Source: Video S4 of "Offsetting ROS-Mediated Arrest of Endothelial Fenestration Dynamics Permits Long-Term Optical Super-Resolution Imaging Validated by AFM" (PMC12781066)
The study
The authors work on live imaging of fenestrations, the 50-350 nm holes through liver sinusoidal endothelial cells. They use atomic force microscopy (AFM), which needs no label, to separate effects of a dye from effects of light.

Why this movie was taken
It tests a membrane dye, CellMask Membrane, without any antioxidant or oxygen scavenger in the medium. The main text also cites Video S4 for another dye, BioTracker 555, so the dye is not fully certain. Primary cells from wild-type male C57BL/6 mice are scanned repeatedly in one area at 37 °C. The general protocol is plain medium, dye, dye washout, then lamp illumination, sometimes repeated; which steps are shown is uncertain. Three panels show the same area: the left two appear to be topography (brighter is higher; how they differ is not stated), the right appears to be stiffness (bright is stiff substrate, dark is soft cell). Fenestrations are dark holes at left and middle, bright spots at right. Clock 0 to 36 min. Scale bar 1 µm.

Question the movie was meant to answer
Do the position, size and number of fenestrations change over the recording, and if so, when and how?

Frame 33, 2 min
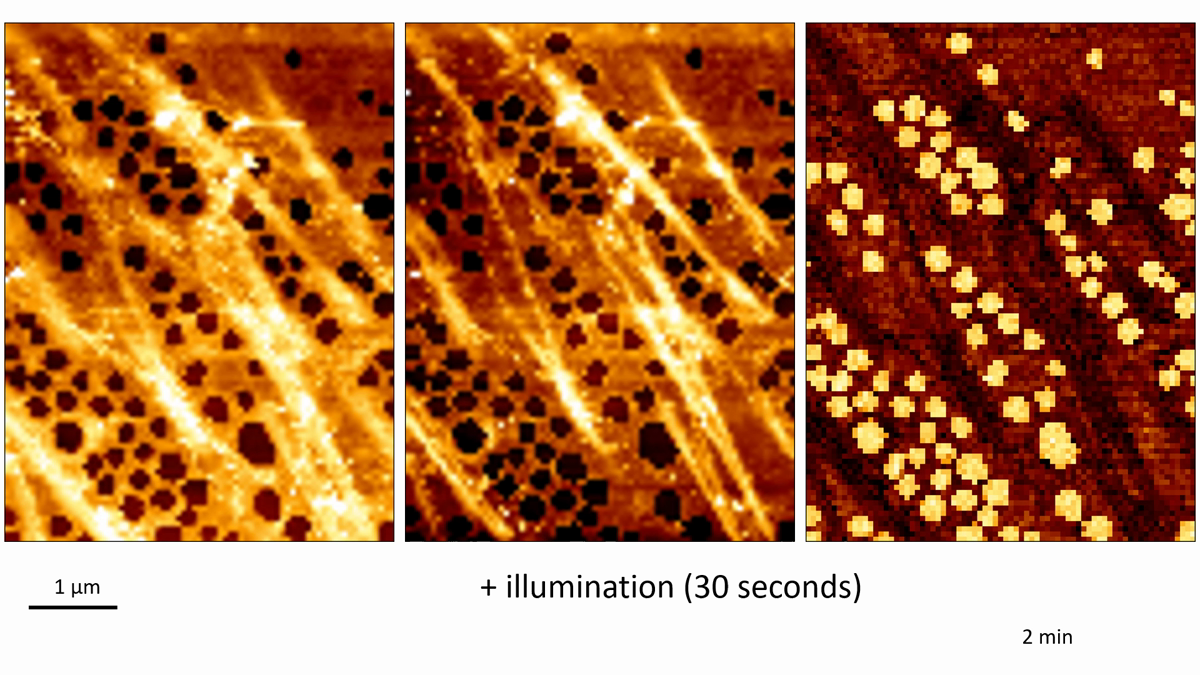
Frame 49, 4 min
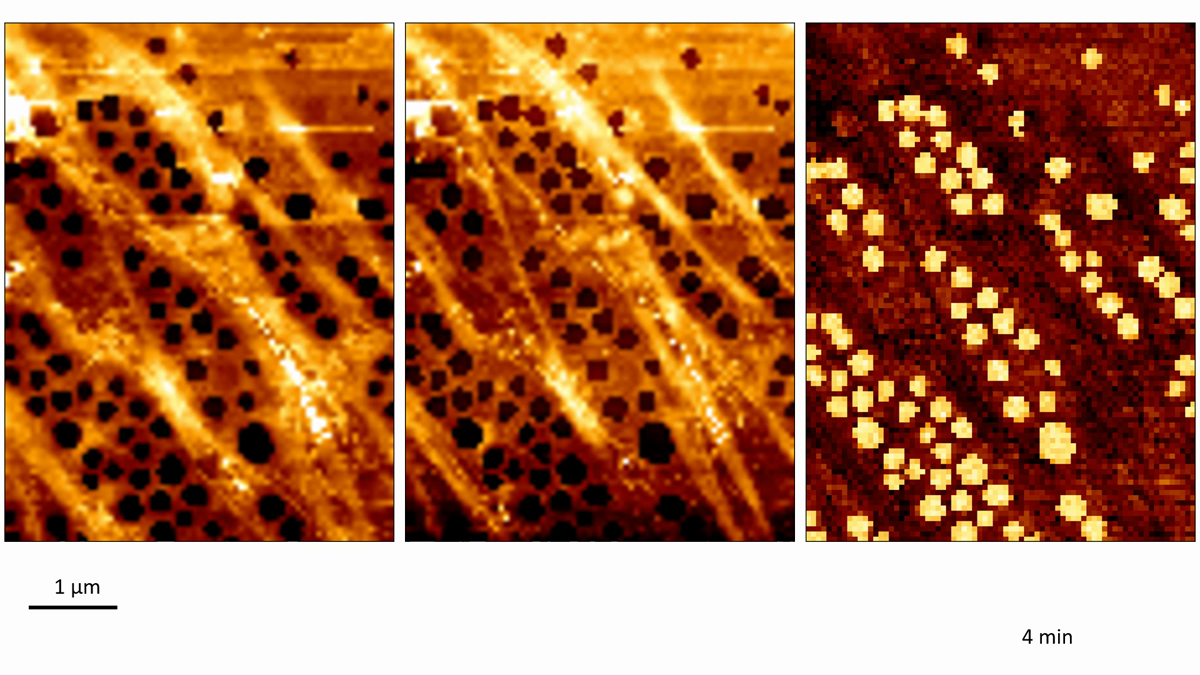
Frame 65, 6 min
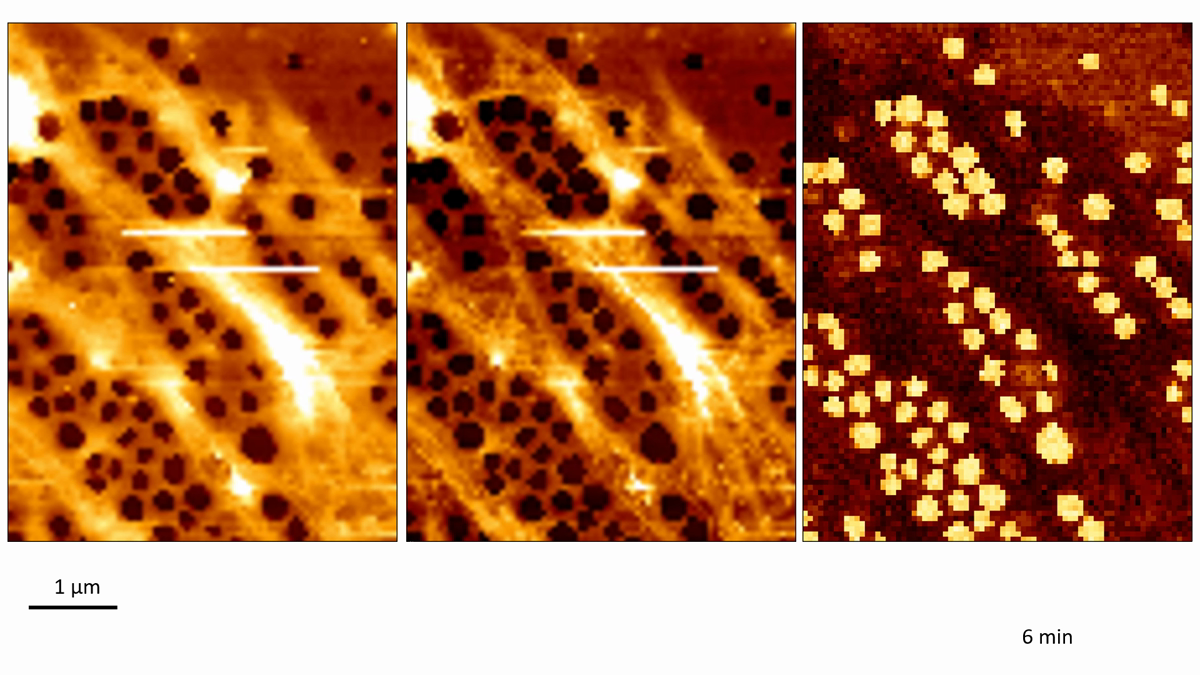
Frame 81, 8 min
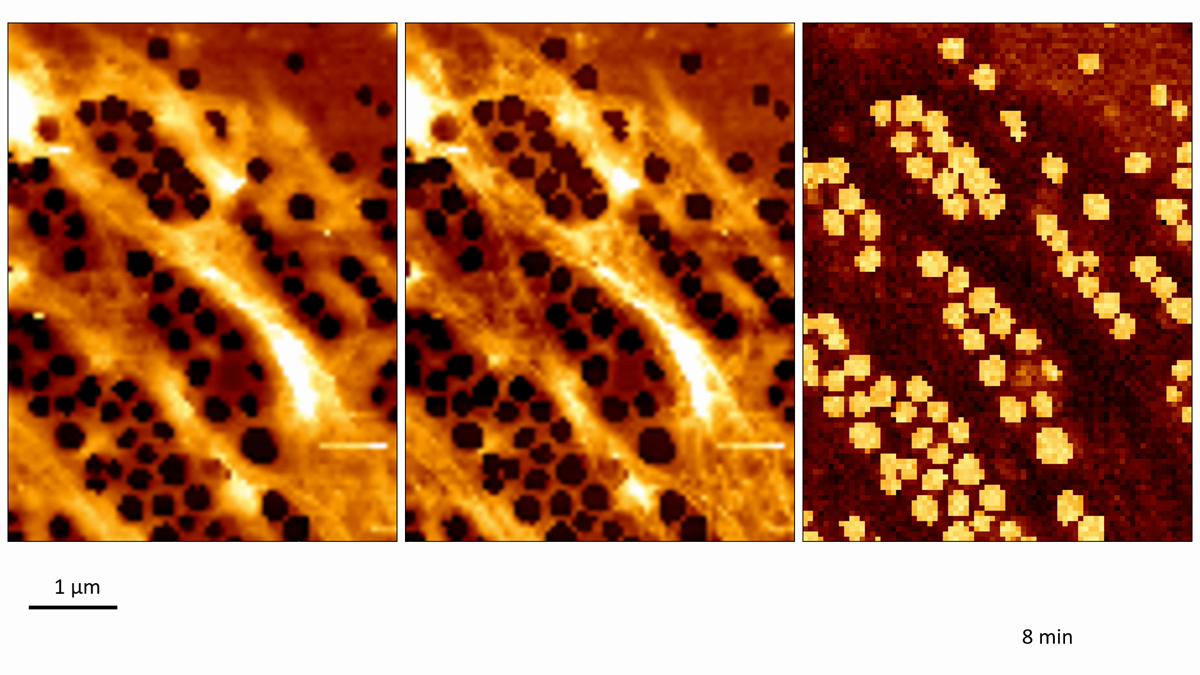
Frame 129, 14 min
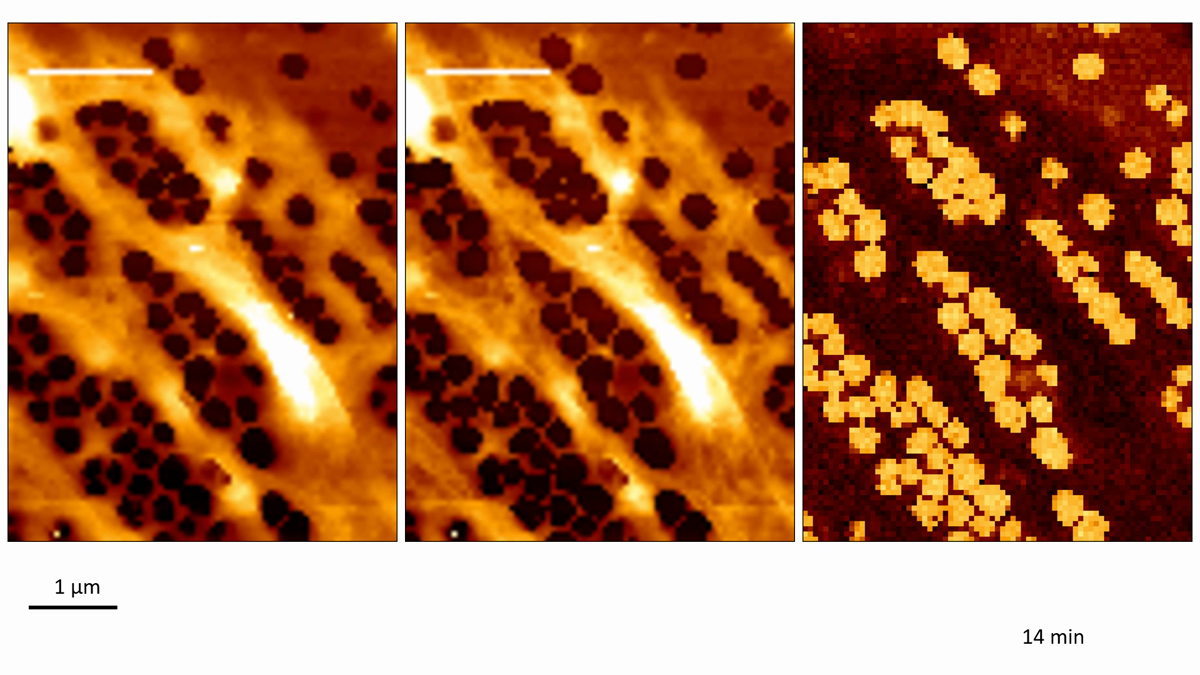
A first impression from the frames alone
Fenestrations become fixed in place yet remain open and able to change diameter. Seen: through 4 min pores shift individually (about 35-45 nm per scan in the earlier notes) and the upper plate rearranges. After 6-8 min the same pores and neighbours can be followed to 36 min with little relative movement, while their diameters still rise and fall. Established: in living cells fenestrations normally migrate within plates and open or close over minutes. Inference: position and aperture may be controlled separately. One possibility is that dye plus light oxidises or crosslinks membrane or cortex, fixing the pores without closing them. The switch follows the first marked exposure, but only one scan precedes that label, so cause is open.

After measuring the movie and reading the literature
Light-exposed liver cell pores freeze but stay open
In the one dye-stained liver cell filmed, the tiny holes through the cell nearly stop moving relative to each other by about 6 minutes on the movie's clock, yet stay open and still widen and narrow, as the source paper itself reports.

What cannot be tested comes first. No movie shows CellMask without light, light without dye, or this cell before any light, so the cause of the arrest rests on the paper's other experiments. There is one cell area, and none of the three other movies repeats the near-complete freeze.

Fenestrations normally migrate through sieve plates, and most close within 20 min (PMC7311612). In this recording they nearly stop. Over 19 scans, with 75-85 pores linked and shared drift and strain removed, median relative movement per 2 min was 50 nm, then 38 nm, then 21 nm at 4-6 min, and mostly 12-25 nm afterwards. Simulated zero motion gave 12-20 nm and injected motion was recovered. The fall occurs in 4 of 4 quadrants and equally in isolated and crowded pores, so crowding does not explain it. Of 78 pores at 8 min, 61 can be followed in every scan to 36 min.

The pores stay open and change size. Paired diameters rise by about 50 nm from 6 to 14 min, fall, rise by 15-19 nm after the second exposure and by 6-18 nm after the third.

Several measurements go against a simple reading. The pores still shift by 39 nm over 28 min. The scan at 18 min shows 70 nm in one quadrant, though it is streaked. The early movement, about 25 nm/min, is already far below the 100-130 nm/min in unlit cells of Figures S10 and S14. Figure S12 marks 0 min as illuminated, whereas the movie puts the label at 2 min. The 0-4 min scans may thus be the tail of an arrest and not a baseline. An order of arrest before widening holds in stiffness but not in topography.

In three of three other movies unlit scans stay mobile, so scanning alone does not freeze pores; after light they slow in part. In one, correlation after the second exposure is as high as in the early scans here.

The finding is in the source paper: text section 2.4.2 and the S12 caption state both the arrest and the repeated widening, and the title names ROS. H2O2 was known to reduce dynamics almost at once (PMC11737494). What I add is numbers, weaker second and third responses where the text says comparable, and an incomplete return in topography. Dye plus light is the best-supported cause (about 80%). Crosslinking, and separate control of position and aperture, remain untested.

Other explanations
Scanning or elapsed time alone, about 7%: against, unlit stages of 3 of 3 other movies decorrelate throughout (lag-5 0.12-0.44); but other dyes, media and cells.
Dye alone, about 6%: dye stages of 3 of 3 movies are mobile, but with BioTracker; for CellMask there is only the paper's statement.
Light alone, about 3%: no movie tests it. Fig. 5B is a mock control for stiffness, not movement, and its caption says no illumination was used while the text says even after illumination.
Tracking or drift artefact, about 2%: against, injected motion is recovered in enlarged scans too, correlation agrees, and chance matches give 125-134 nm residuals.
Crowding of enlarged pores, about 2%: against, isolated pores slow as much as crowded ones, and open area is still 0.18 at 6 min.
For size only: contrast or threshold effects may make part of the diameter change (about 20%), as the two channels disagree on the return; 0->32 is +18 nm in stiffness and +57 nm in topography.

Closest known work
Nearest: PMC12781066 (source, opened): same recording, same arrest with open, size-changing pores, same dye-light-ROS explanation. Left as new: only the numbers for displacement and paired diameters.
PMC11737494 (opened): H2O2 on rat LSECs under live AFM reduces fenestration dynamics nearly immediately, then closes and later reopens pores; differs in having no dye or light and in closure instead of widening.
PMC7311612 (opened): normal state; fenestrae migrate, 75% last under 20 min, diameters change up to 300%; no arrest.
PMC5554186 (opened): live AFM with cytochalasin B and antimycin A; no dye-light arrest.
PMC11636152 (opened): mentions phototoxicity of STED and limited responsiveness of live LSECs.
Di Martino et al. (not opened, not found): according to the source, CellMask Orange STED showed arrested dynamics together with enlarged fenestrations, so the pairing was seen before.

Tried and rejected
Arrest clearly preceding enlargement: withdrawn, since topography already rises at 4->6 min. No third widening: withdrawn, since paired diameters rise at 32->36 min. The 94% match as proof of persistence: replaced by 61 of 78 unbroken tracks, since chance matching is 50-58%. Otsu plus watershed segmentation merged enlarged neighbours (count 88 to 68) and was dropped. Absolute correlations between movies are not comparable, because pixel size relative to pore size differs and the scale of si_001-003 is approximate; individual pores were not tracked there. Page 14 of the supplement could not be shown; S13 and S14 are on page 13.

